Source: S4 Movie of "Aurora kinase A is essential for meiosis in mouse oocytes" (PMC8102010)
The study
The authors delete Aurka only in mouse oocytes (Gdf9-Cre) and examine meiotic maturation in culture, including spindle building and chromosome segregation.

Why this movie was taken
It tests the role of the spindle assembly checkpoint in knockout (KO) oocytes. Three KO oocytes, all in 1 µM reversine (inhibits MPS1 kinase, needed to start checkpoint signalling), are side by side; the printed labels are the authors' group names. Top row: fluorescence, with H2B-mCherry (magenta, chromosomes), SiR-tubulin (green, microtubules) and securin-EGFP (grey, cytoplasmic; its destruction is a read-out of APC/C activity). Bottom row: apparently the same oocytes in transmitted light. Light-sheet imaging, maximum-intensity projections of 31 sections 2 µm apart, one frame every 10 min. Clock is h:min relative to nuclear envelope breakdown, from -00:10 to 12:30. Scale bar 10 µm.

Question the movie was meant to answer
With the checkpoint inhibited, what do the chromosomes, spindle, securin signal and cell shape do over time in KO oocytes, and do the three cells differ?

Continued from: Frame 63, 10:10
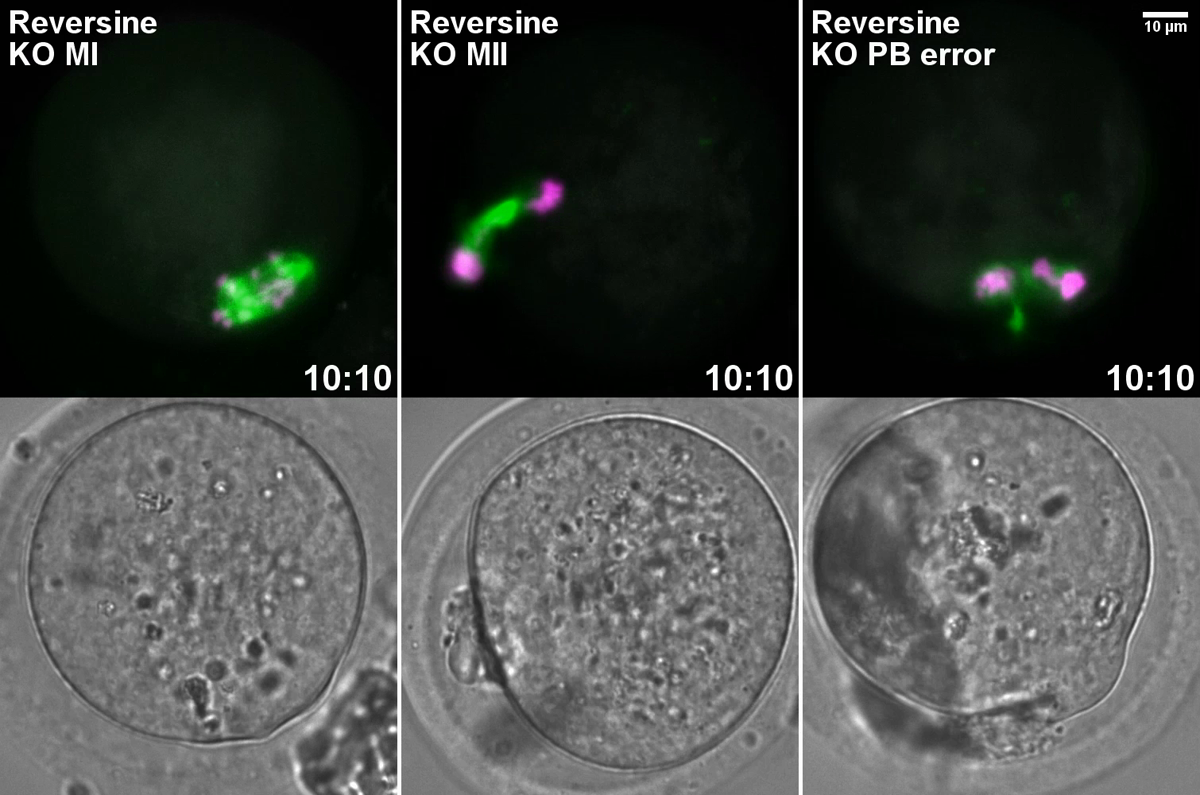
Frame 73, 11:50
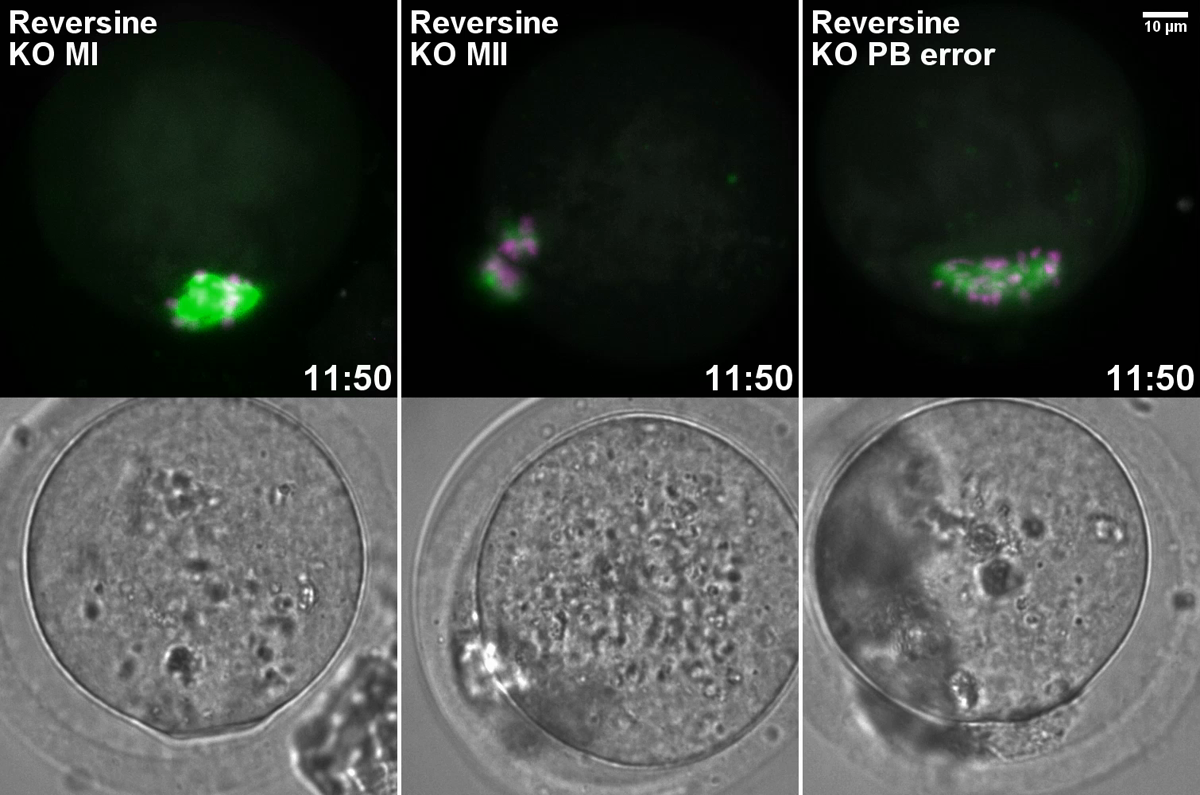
The three oocytes now settle into different outcomes. The second completes cytokinesis: its midzone microtubules thin, kink at the neck by 11:00 and are gone by 11:20, leaving one H2B-marked set in the polar body. The set kept in the egg moves toward the cortex and loosens by 11:50 with faint tubulin beside it, probably the start of meiosis II spindle assembly.

The third oocyte undoes its separation. Both sets rejoin by 10:30, the stalk into the protrusion disappears by 10:40, and one spindle rebuilds with many scattered chromosome bodies. The small polar body remains but shows no H2B signal, so the ring cut off cytoplasm alone. The egg has apparently kept all its chromosomes, probably including separated homologues.

Securin rises again in both of these cells, by roughly a third since 10:10. Mouse oocytes normally re-accumulate securin after meiosis I (PMC12436617), so APC/C has probably switched off and both have moved on toward meiosis II, with or without dividing their chromosomes.

The first oocyte never divides, and its securin does not recover. Its tubulin-rich spindle slides along the cortex and shortens after 11:00, chromosomes still scattered; the adjacent surface is only slightly peaked. Reversine therefore does not ensure division without AURKA.

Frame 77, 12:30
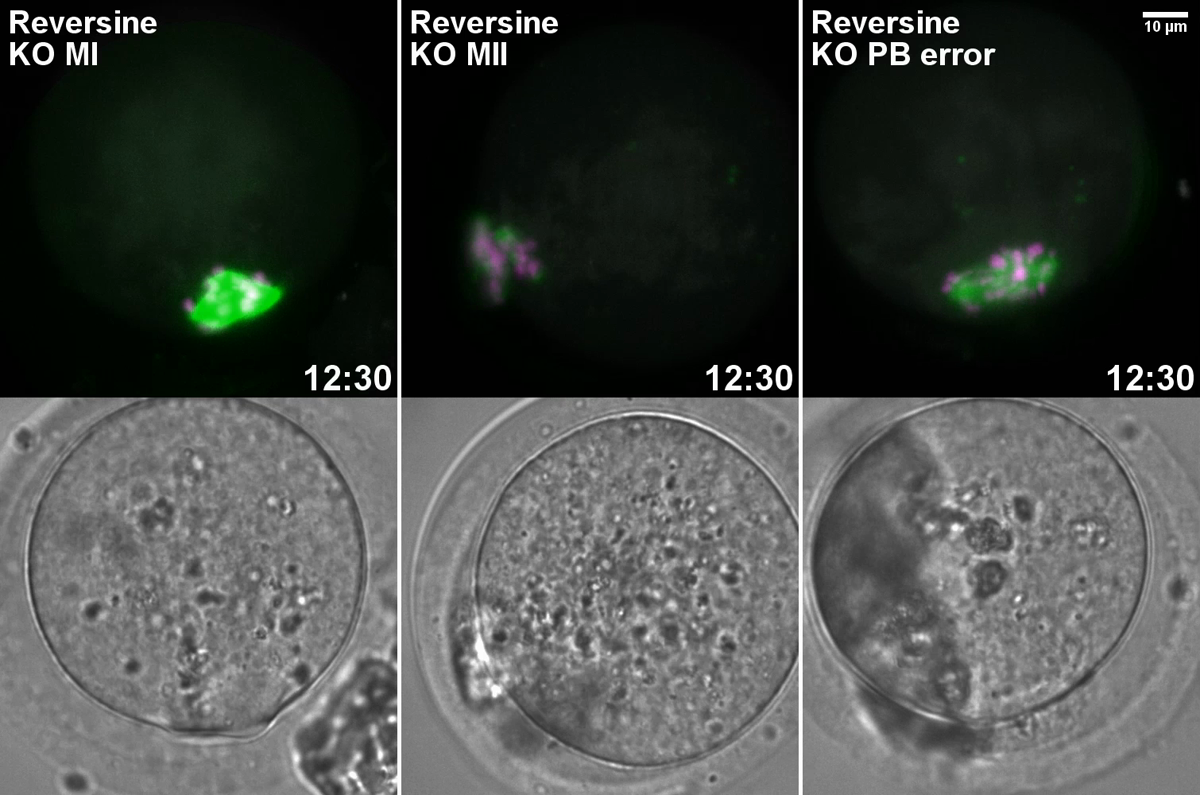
The three oocytes hold the outcomes they had reached by 11:50, so none corrects its meiosis I by the end of the movie. The first still has one dense, undivided spindle, which becomes more lopsided as it slides along the cortex. The flattened surface follows it and forms a blunt shoulder by 12:30, suggesting that chromatin still remodels cortical actin, but no ring closes.

The second keeps one chromosome set in the polar body and one in the egg. Both loosen and shift until they lie side by side in projection, with only faint SiR-tubulin. No bipolar meiosis II spindle is visible, so completing meiosis I does not restore quick spindle assembly.

The third keeps all visible chromosomes in the egg. Its spindle shortens, broadens and tilts, with chromosomes unaligned; its polar body, still without H2B, becomes indistinct, perhaps out of focus.

Reversine thus permitted securin loss and division attempts, but success probably depended on spindle organisation and placement, which differed between cells.

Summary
After nuclear envelope breakdown, each oocyte must build a spindle without centrioles, activate APC/C to destroy securin, separate homologues and bud off one set. Without AURKA, all three first gathered their chromosomes into compact masses with little tubulin (01:30). Microtubule balls then spread the chromosomes in the first and third cells by 03:10, and in the second partly at 03:30–04:00 and more clearly by 05:50. The balls stretched into irregular spindles without a convincing metaphase plate, while securin began to fall around 03:00–04:00 and was below 40% of its peak in all three by 07:10.

The first oocyte bulged twice (04:40–05:50 and about 07:00–07:40) but retracted both times, ending with an undivided, tubulin-rich spindle beneath the cortex. The second separated two sets by 09:20, had one in a polar body by 10:10 and lost its midzone by 11:20. The third separated its chromosomes at 08:30 along the cortex. A protrusion formed beneath the midzone, briefly overlapped parts of both sets in projection, and closed without them. Its sets rejoined by 10:30, leaving a polar body without visible H2B and one rebuilt spindle in the egg.

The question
The movie answers this largely. With the checkpoint inhibited, securin falls in all three KO oocytes (compare 03:10 with 07:10), and all change shape, but only the second places chromosomes in a polar body (10:10, 12:30). The first fails to divide (07:10, 10:10, 12:30), and the third makes a misplaced, apparently chromosome-free polar body (08:30, 10:10, 12:30). Securin ends differently too: it drops to about a seventh of its peak and then rises again in the two cells that separate chromosomes, but levels off at over a quarter in the first. Checkpoint inhibition is therefore compatible with division but does not ensure it.

This movie has no untreated oocyte. In the study's companion movie (S3), a KO oocyte without reversine loses only about a quarter of its securin over the same time and does not divide. That makes bleaching a minor part of the fall and supports the checkpoint as the brake, while a normal oocyte in reversine destroys securin sooner and makes a polar body. Three cells give no frequencies, and segregation accuracy cannot be judged.

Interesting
1. The third oocyte reverses its separation: two sets at 08:30 share one spindle by 10:30. I am confident of the rejoining, less so of its cause. Securin rises again as they rejoin, so APC/C has probably switched off and CDK1 may be rising before the sets are partitioned, giving a meiosis II-like spindle with all the chromosomes. A cyclin B1 reporter and chromosome spreads would test this.

2. The first oocyte's spindle gains tubulin after securin falls, while its chromosomes stay scattered. Its securin neither falls as far as in the other two nor recovers, which fits incomplete APC/C activity, enough to make the surface bulge but not to activate separase fully. Homologues could also have separated without moving apart. A separase sensor, cyclin B1 imaging and kinetochore tracking could decide.

3. The second oocyte's chromosomes move toward the cortex by 03:10 with very little tubulin, later cross to the far side (08:30–09:10), and this slowest spindle builder divides best. Actin transport is plausible, but cell rolling could mimic some movement, and the link to success rests on one cell. Actin inhibition with a fixed cortical landmark, and timing in many cells, would test both.

